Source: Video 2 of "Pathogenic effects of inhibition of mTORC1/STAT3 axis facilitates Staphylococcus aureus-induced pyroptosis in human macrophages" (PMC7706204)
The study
The authors use macrophages derived from the human THP-1 monocytic leukaemia line (differentiated with PMA, then polarised to the M1 type with IFN-γ and LPS). They study Staphylococcus aureus infection and test whether mTORC1 and STAT3 signalling have any role in pyroptosis, a lytic, caspase-dependent form of cell death.

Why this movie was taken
It follows live macrophages given the mTORC1 inhibitor rapamycin (100 nM, 6 h), with no bacteria mentioned. It was filmed on a laser confocal microscope; the image is a single greyscale panel that looks like transmitted light, and no fluorescent marker is mentioned. Blue arrows were added by the authors to mark cells of interest. No clock or scale bar is visible; frame interval, total duration and whether filming was during or after the 6 h treatment are not stated.

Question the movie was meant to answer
Do the shape, size and integrity of macrophages change under rapamycin, and if so, how and in which cells?

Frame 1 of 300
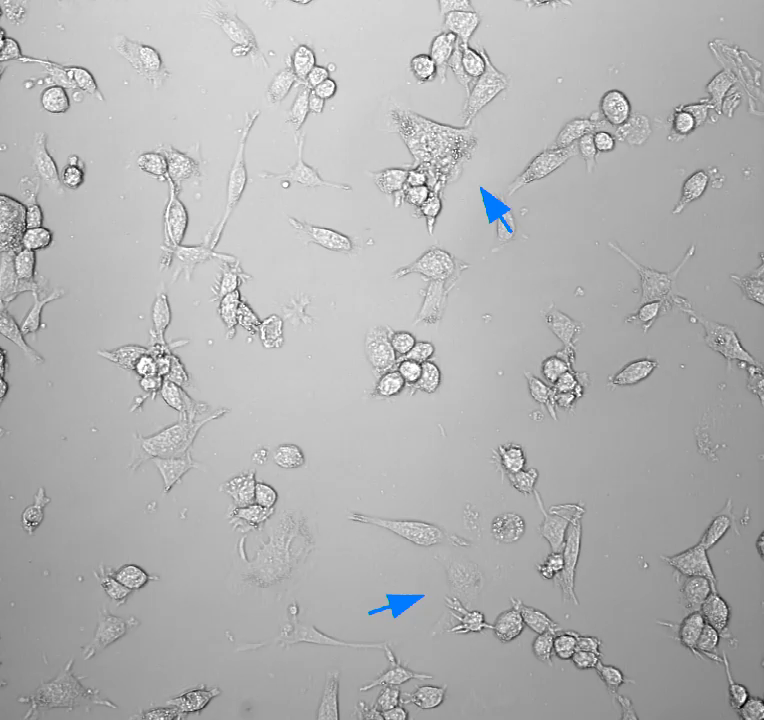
These are human THP-1 cells that PMA has turned into adherent macrophages and IFN-γ plus LPS has pushed to the M1 state. They grip the substrate through actin-based adhesions, and their membrane and ion pumps hold cell volume steady. In macrophages generally, LPS priming raises inflammasome components; if caspases then cleave gasdermin D, pores open, water enters and the cell swells and lyses. mTORC1 matches protein synthesis and growth to nutrients and restrains autophagy. Rapamycin, bound to FKBP12, inhibits it, so the experiment asks whether losing that signal, apparently without bacteria, alters cell shape or survival.

The population is mixed at the start. Many macrophages are attached and intact, drawn out into spindles or stars with long processes, while others are round and packed in clusters, probably less spread or loosening their adhesion. Near the upper arrow, a very broad, granular cell, or several merged or overlapping cells, abuts a clump of smaller round ones. Near the lower arrow, a spiky, contracted cell lies beside a pale, flat cell body. That body and a few similar ones elsewhere could be lysed remnants or just very thinly spread cells; without a membrane-integrity dye, one frame cannot decide, nor attribute any damage to rapamycin.

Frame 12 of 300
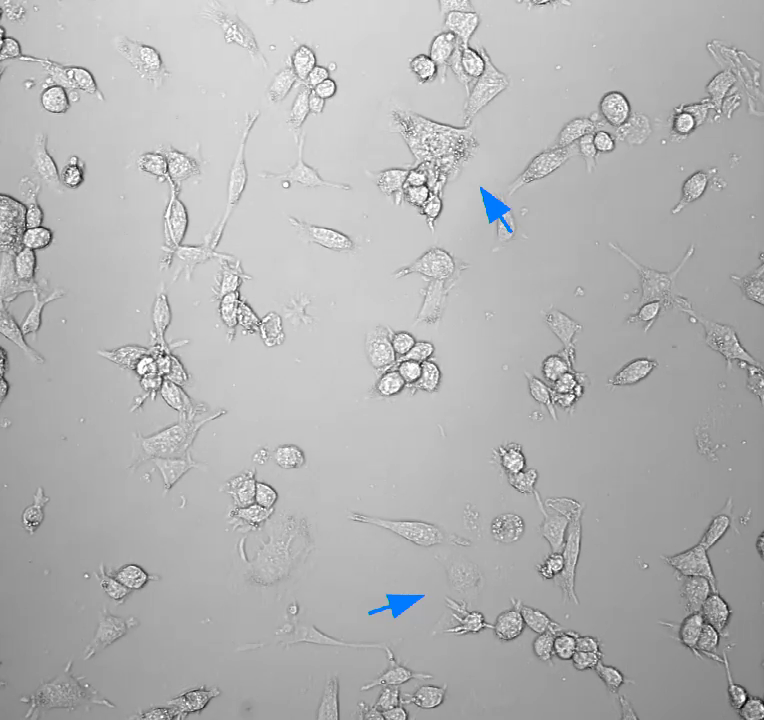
Over this interval the macrophages hold their volume and adhesion almost unchanged. The spindle and star-shaped cells keep their long processes in the same places, so their actin-based anchorage persists, and the round cells in clusters neither swell nor detach. The broad granular cell by the upper arrow keeps its outline, as does the pale body by the lower arrow. The spiky cell beside that body shifts its shape only slightly and its spikes stay attached, which suggests minor cortical remodelling.

One round cell in the group at the top has a more uneven margin than at the start. This could be early ruffling or blebbing driven by cortical contraction, but a small focus change could look similar, so it needs following.

No cell visibly balloons or lyses here. That argues against widespread, abrupt membrane failure in this window, but without a known frame interval it says little about rapamycin's slower effects on growth and autophagy.

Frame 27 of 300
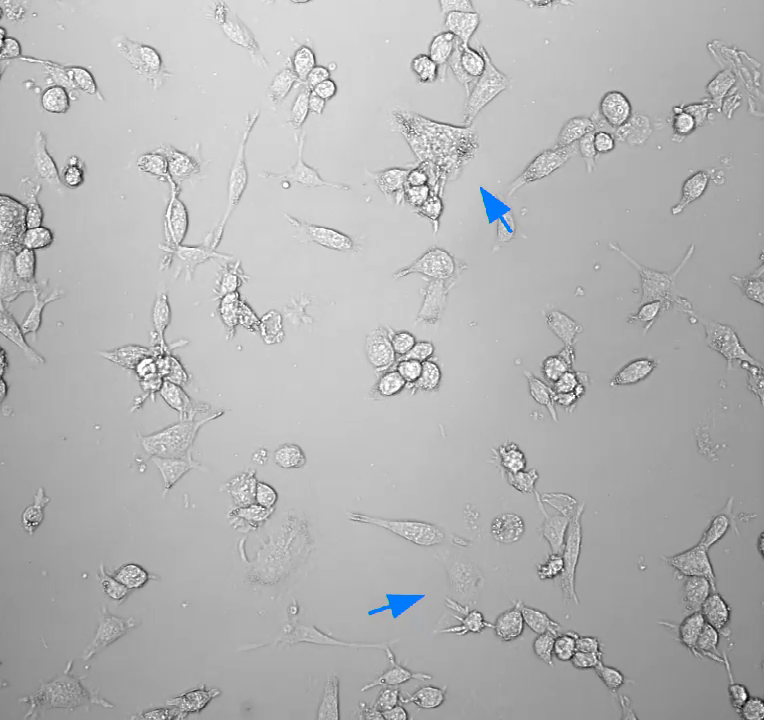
The macrophages are still mostly holding their volume and anchorage, but a few are rearranging locally. In the broad granular cell by the upper arrow, dark granular material gathers at two of its corners, gradually, while the middle looks smoother. The cell stays attached and does not balloon. This probably reflects membrane ruffling or vesicles collecting where the cortex pulls on its adhesions. Autophagic vacuoles would fit rapamycin, but transmitted light cannot identify the granules.

The round cell in the top group keeps its uneven, dark margin, so the earlier change is probably real cortical remodelling rather than a passing focus shift. It has not swollen. Below and right of centre, a thin, fan-shaped body slides a short way across its neighbours toward a pair of granular cells. It could be a small crawling cell or a cell fragment.

Round clusters, spindles, the spiky cell by the lower arrow and the pale body beside it change little. These local changes occur without visible lysis, and without an untreated control they cannot be assigned to mTORC1 inhibition.

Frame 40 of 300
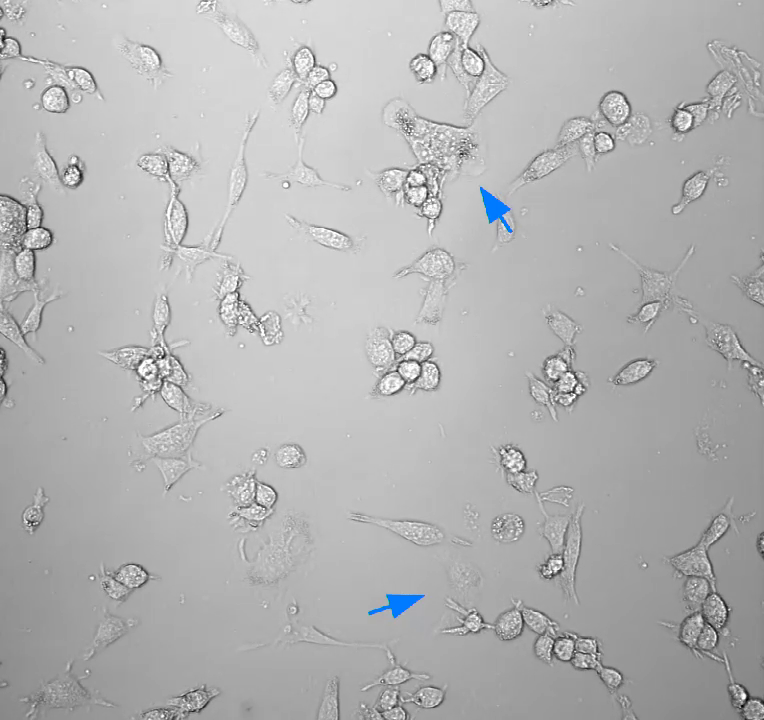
The broad granular macrophage by the upper arrow now begins to balloon, the first clear sign in this movie of membrane lifting away from its cortex. At its outer upper corner a faint, irregular flap with a small bead beyond it appears by frame 34. By frame 37 it has rounded into a smooth, clear bulge, which persists through frame 40. A fainter one forms at the opposite corner, next to the arrow. Both arise where granular material had gathered, so my earlier reading of simple ruffling looks less likely: those corners were probably sites of cortical weakening.

The bulges contain few granules, which fits watery cytosol pushing out membrane. In pyroptosis, gasdermin D pores let in ions and water and produce such balloons, but other lytic death can too, and a thin lamellipodium cannot yet be excluded. The cell body remains attached and granular, so lysis is not shown.

Most neighbours, including the adjoining round cells, stay unchanged, so this is a local event rather than a synchronous response to rapamycin.

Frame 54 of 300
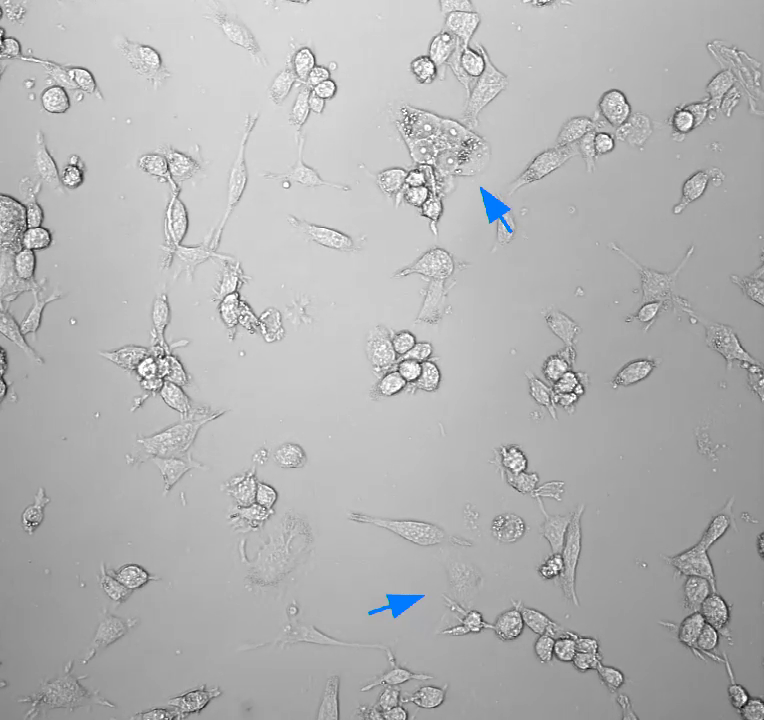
The broad macrophage by the upper arrow passes from local ballooning to swelling of the whole body. Its outer upper balloon fades around frame 45 and is gone by frame 47, while the balloon beside the arrow broadens into a clear lobe. The upper edge, stretched concave toward the spindle-shaped neighbour at frame 40, straightens by frame 47 and bulges outward by frame 54. The cell has probably lost tension at that anchorage while internal pressure rises.

Over the same frames, at least four round nuclei, each with a dot that is probably a nucleolus, emerge from the formerly granular middle and sharpen. Water diluting the cytoplasm would explain this, because thinned cytoplasm no longer hides them. They stay round and unfragmented, which fits pyroptosis or another lytic death better than classical apoptosis. A dye or released LDH would be needed to show when the membrane becomes leaky.

The several nuclei, with faint internal borders, indicate a multinucleate macrophage or tightly joined cells. A lamellipodium now looks unlikely. A small clear balloon also rounds up between this cell and the adjoining cluster. The cluster's round cells and the pale body by the lower arrow change little, so the failure remains local, and rapamycin's role remains untested.

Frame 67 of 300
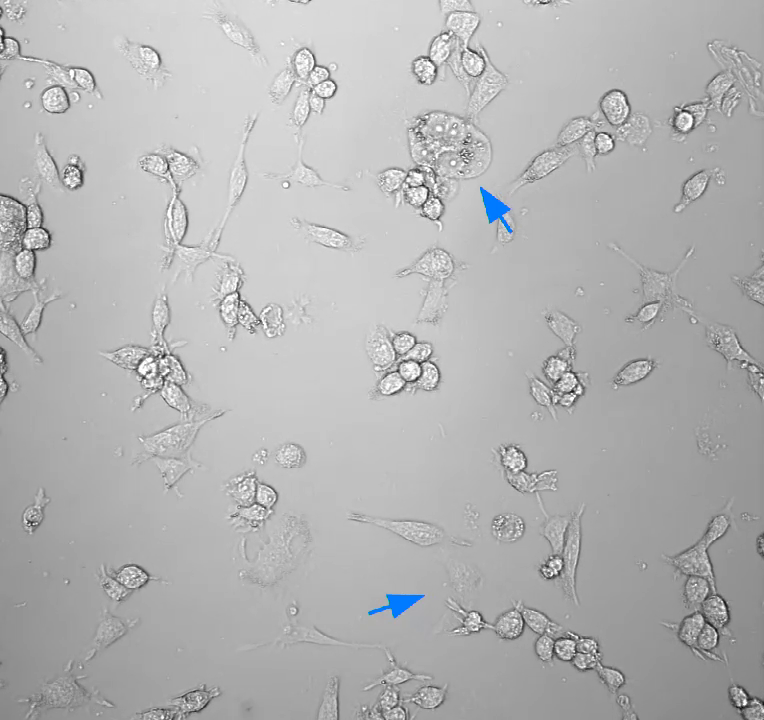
The broad macrophage by the upper arrow now rounds up, giving way from an angular, anchored sheet to a smooth, domed body. Its outer upper corner stays pointed until about frame 61. It then pulls in, and by frame 67 the free edge is a continuous curve joined to the lobe beside the arrow. Probably its cortex and adhesions have let go while water entry keeps the membrane taut. The nuclei remain round and visible, and the corner granules start to disperse, as expected in a diluted, less structured cytoplasm.

A cell that still rounds and holds a smooth edge has probably not ruptured fully, so swelling and dilution remain the best explanation for the exposed nuclei. Small gasdermin-type pores would allow this, but other lytic routes would too.

The spiky cell by the lower arrow shortens one lower process, while the pale body beside it persists. In the lower right corner, a rounded cell pulls in the long, straight process that reached a neighbouring cluster, losing most of it between frames 57 and 62. It does not swell, so contraction can act without lysis. Most other cells keep their shape, so rapamycin is not causing synchronous swelling here.

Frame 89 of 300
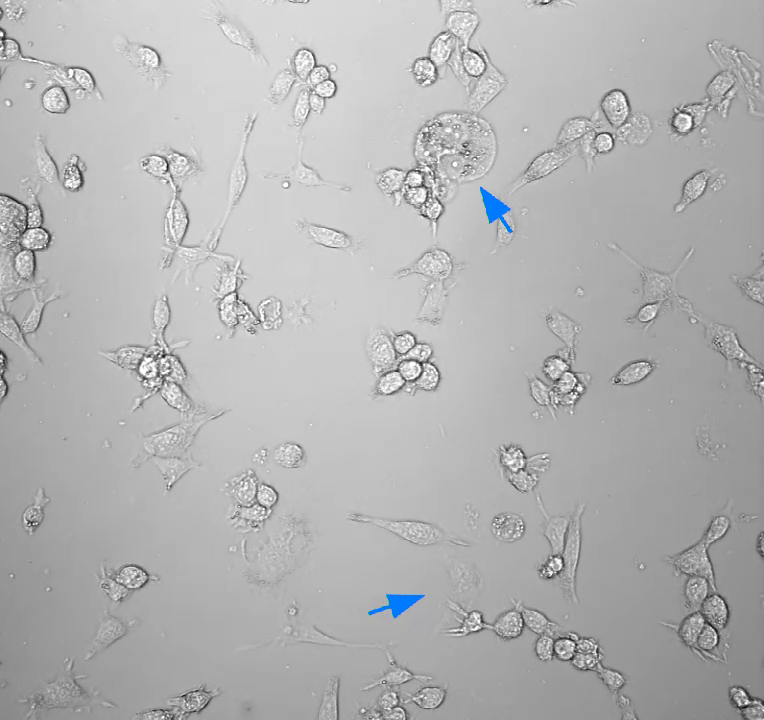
The broad macrophage by the upper arrow finishes rounding up and becomes an almost circular, taut dome. The change is gradual: its last angular side, facing away from the arrow, draws in, while the free outer margin moves outward, gaining roughly a tenth to a quarter in radius depending on direction. Its cortex and adhesions probably no longer hold a spread shape, so pressure from water entry sets its outline. The corner granules scatter into separate dark dots across a clear interior, supporting the idea that the cytoplasm is diluted and its scaffold is failing. The nuclear outlines become harder to follow, perhaps because they lie at other depths in the thicker dome, so nuclear breakdown cannot be claimed.

The smooth edge still contains the organelles. This fits the ballooned stage of pyroptosis, but also other swelling deaths.

Below and right of centre, the fan-shaped body folds and slides along the granular pair, passing from the lower cell to the upper one. It has now travelled about one and a half of its own lengths since the start while the pair stays put, so it is probably crawling with working actin. The pale body by the lower arrow and most other macrophages change little.

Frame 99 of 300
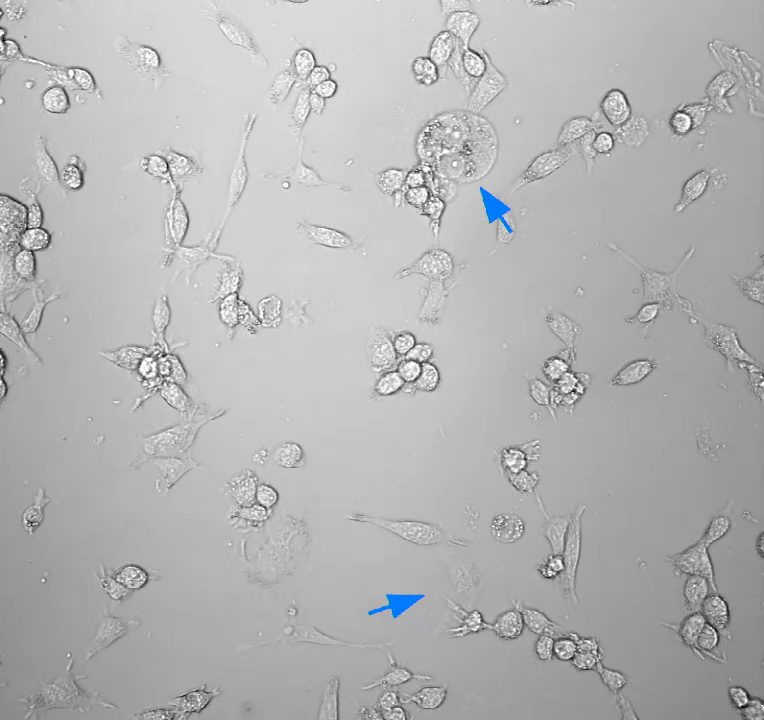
The broad macrophage by the upper arrow has reached a plateau. Its taut, circular outline keeps almost the same diameter, so rapid swelling has ended without visible collapse. The membrane probably now holds a near balance: solutes and water may have equilibrated across leaky pores, or membrane tension may be limiting further entry. A smooth rim does not prove an intact barrier, because gasdermin-sized pores are too small to see and would leave the envelope standing, so this shape cannot separate pyroptosis from other swelling deaths. Inside, the dark granules make small shifts and some lose sharpness. This fits organelles drifting in diluted cytoplasm with little scaffold, although changing depth within the dome would also blur them.

The adjoining round cells stay compact, with only slight edge remodelling, so they are not following it into ballooning. The pale body and spiky cell by the lower arrow are essentially unchanged, and most spindle cells keep their processes. The failure therefore remains local, and its link to mTORC1 inhibition untested.

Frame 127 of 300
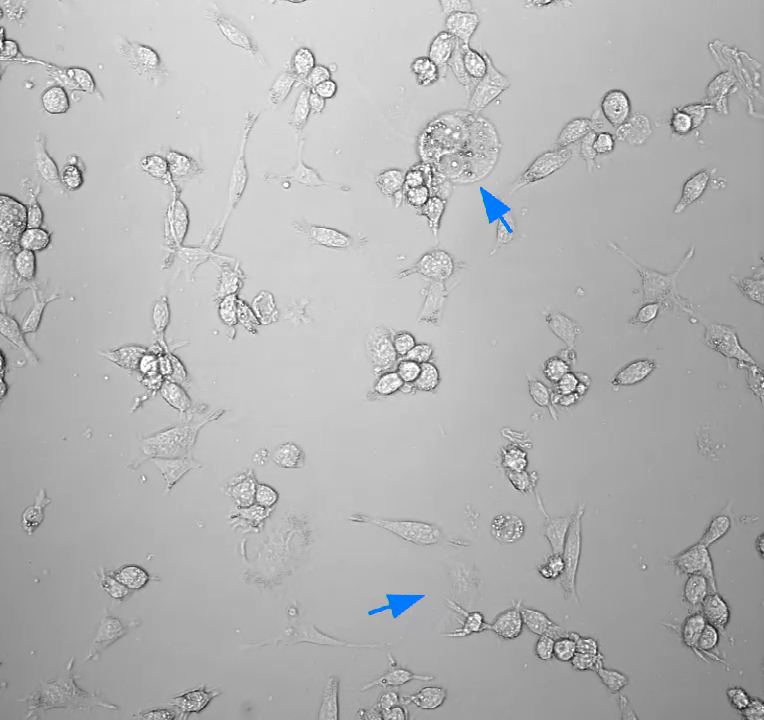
The broad macrophage by the upper arrow stays in its ballooned plateau, with its rim taut and its free margin creeping outward by only about 3-4 per cent. Probably water entry is now almost balanced by leakage or by membrane tension. Small dark granules keep changing position within the clear cytoplasm, and some nuclear outlines are less distinct. Drifting organelles in a weakened scaffold would explain this, but so would depth changes in the dome. The envelope has not visibly collapsed, so final rupture is still not shown.

Other macrophages remodel without swelling. The fan-shaped body climbs over the upper cell of the granular pair and by about frame 124 lies free just beyond it. Its continuous travel across other cells makes a crawling small cell or a motile cell fragment likely, although no nucleus can be made out. The uneven round cell in the top group becomes more lobed, supporting continuing cortical contraction or blebbing. By the lower arrow, the spiky cell slightly rearranges its processes while the pale body persists, if fainter. These limited, different responses still argue against a synchronous effect of rapamycin.

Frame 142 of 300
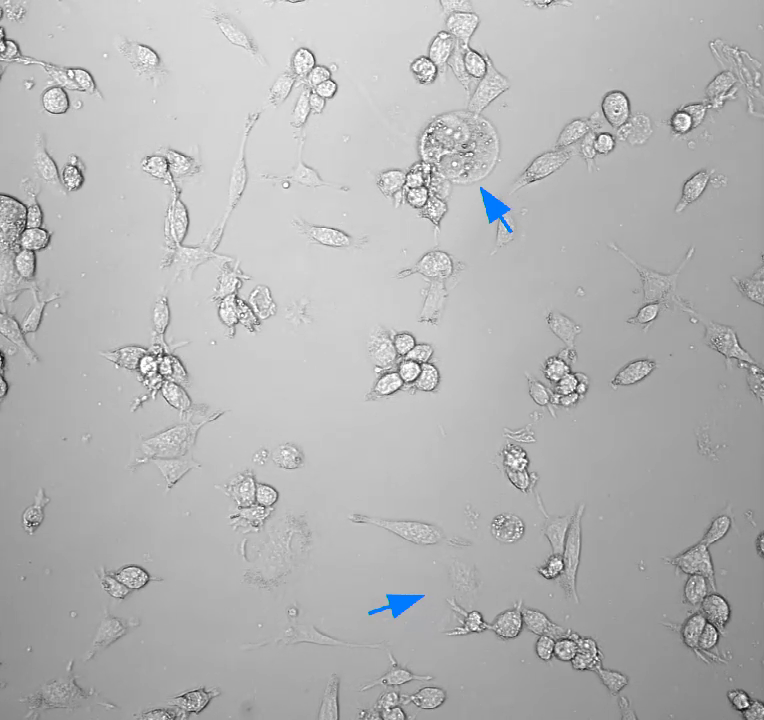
The broad macrophage by the upper arrow holds its ballooned plateau: its rim keeps the same near-circular outline, so the membrane still bounds the swollen space and shows no collapse. Inside, dark granules remain scattered and shift slightly, adding support for organelles loosened in diluted cytoplasm but revealing no new stage of death.

The uneven round cell in the top group partly smooths over, filling in its deepest notch without clearly enlarging. Its cortex probably reattached to the membrane and pulled blebs or ruffles back in. Such recovery requires working actomyosin, so its earlier unevenness now looks like reversible remodelling rather than a step toward lysis, though cell rotation could contribute.

The fan-shaped body pauses close beside the knobbly cell it has just crossed, staying separate from it. By the lower arrow, the pale body remains faint but present, without progressive loss of material that can be told from optical change. Most other macrophages keep their anchorage and volume.

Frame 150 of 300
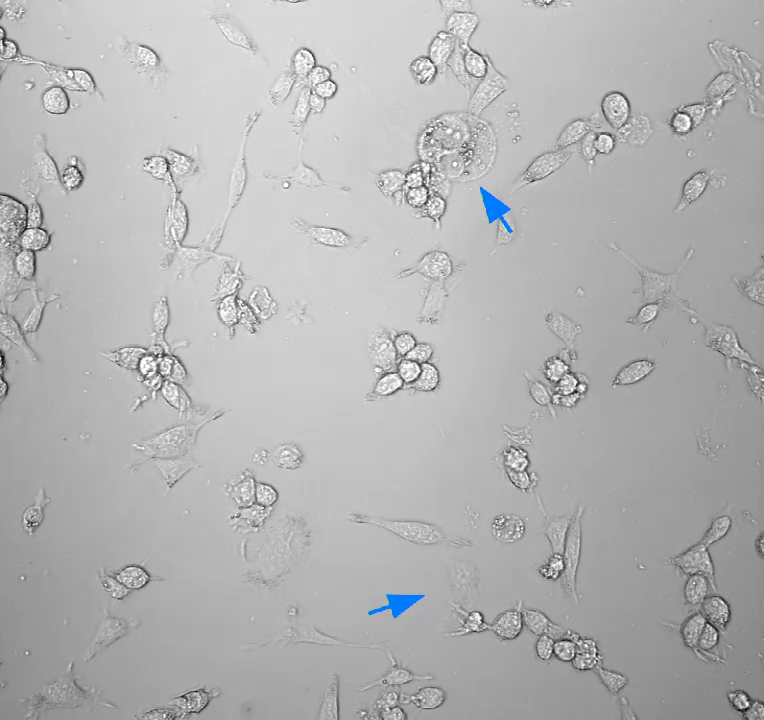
The broad macrophage by the upper arrow probably ruptures now, the first evidence of a breach larger than molecular pores. Between frames 147 and 149 its free margin jumps inward by about 4-5 per cent, after creeping outward or holding until then. In the same step a small group of granules or vesicles appears a little way outside that margin, while dark granules inside shift into the clear side facing them. A sudden loss of pressure through a membrane tear explains all three together.

Gasdermin pores, about 15-21.5 nm wide, are far too narrow to pass organelles (PMC12547243), whereas NINJ1 drives the larger rupture in other pyroptotic macrophages (PMC9754625). Swelling followed by sudden rupture is also the order seen in pyroptotic mouse macrophages, although such corpses can retain organelles (PMC6294780). The envelope stays rounded, so any tear was probably small. No opening is visible, though, and material drifting in from the medium could still account for the outside granules alone.

In the adjoining cluster, the lowest cell changes from angular to rounder by frame 147 without ballooning, which fits contraction or loosened adhesion. The pale body by the lower arrow and most other macrophages change little, so the damage remains local.

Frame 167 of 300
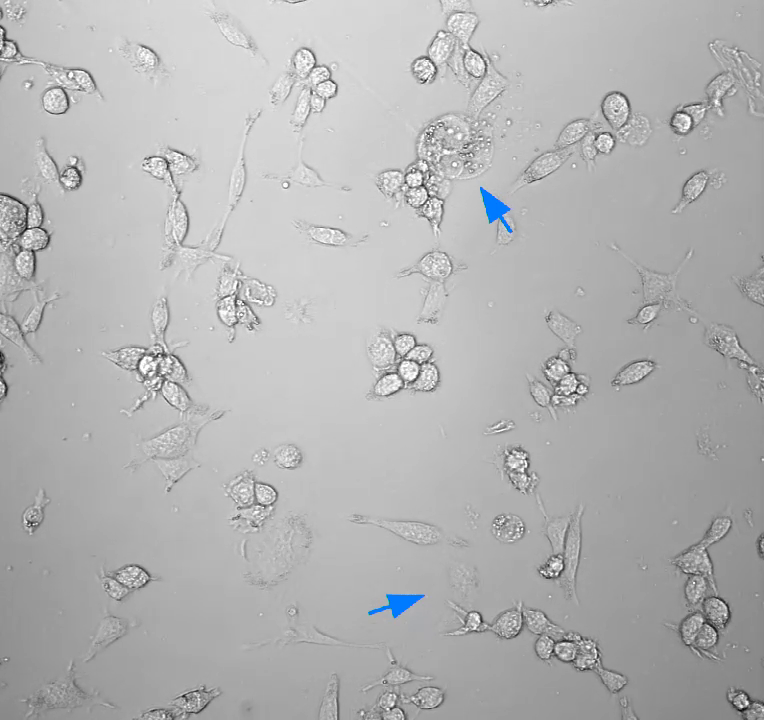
The broad macrophage by the upper arrow is probably still losing contents through a breach its membrane has not resealed. Granules or vesicles outside its outer margin become more numerous and spread farther away through frame 167, while dark granules inside keep dispersing into the clear side facing them. This one-sided increase favours a tear over passing debris, although no opening is visible. The free margin is now roughly a tenth closer to the centre along several directions than just before the granules appeared, and the rim becomes fainter and less smooth, as expected if pressure and membrane tension fall. The envelope still stands, so a sudden first release gives way to gradual deflation rather than collapse.

The lowest cell in the adjoining cluster draws out to a point again, so its earlier rounding was reversible remodelling. Below and right of centre, the fan-shaped body folds into a narrow strip and moves on from the granular pair, as a crawling cell or fragment would. By the lower arrow, the pale body looks smaller and fainter, but its optical contrast is too low to establish real loss. Most other macrophages remain anchored.

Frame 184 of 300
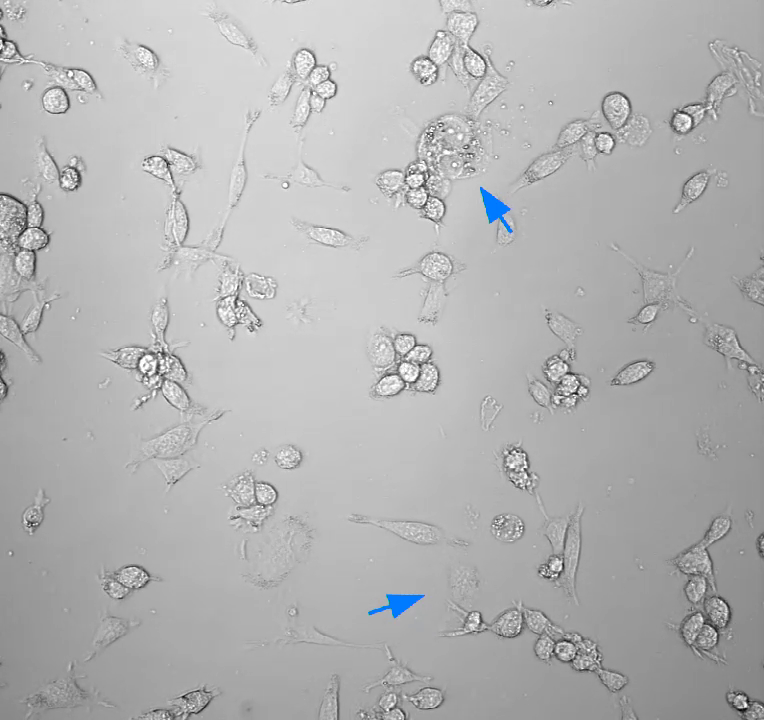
The broad macrophage by the upper arrow continues to deflate slowly, probably because its breach stays open and its membrane can no longer hold pressure. Its outer margin draws in slightly and becomes fainter and less regular, while dark granules inside regroup toward that side. Granules outside are most numerous around frame 172 and remain scattered beyond the same margin at frame 184, as expected if they left the cell and then spread away. The opposite rim and the attachment to the adjoining cluster persist, so the envelope is sagging rather than bursting.

Neighbours still show reversible cortical activity. The lowest cell in the cluster rounds again, keeping a thin tail, and the uneven cell in the top group becomes lobed once more without enlarging, so its earlier smoothing was one phase of repeated remodelling.

Below and right of centre, the fan-shaped body spreads open again and moves away across bare substrate while keeping a similar area. Folding, spreading and steady travel make active crawling more likely than passive debris. The pale body by the lower arrow is clearer again, so its apparent shrinkage was probably optical.

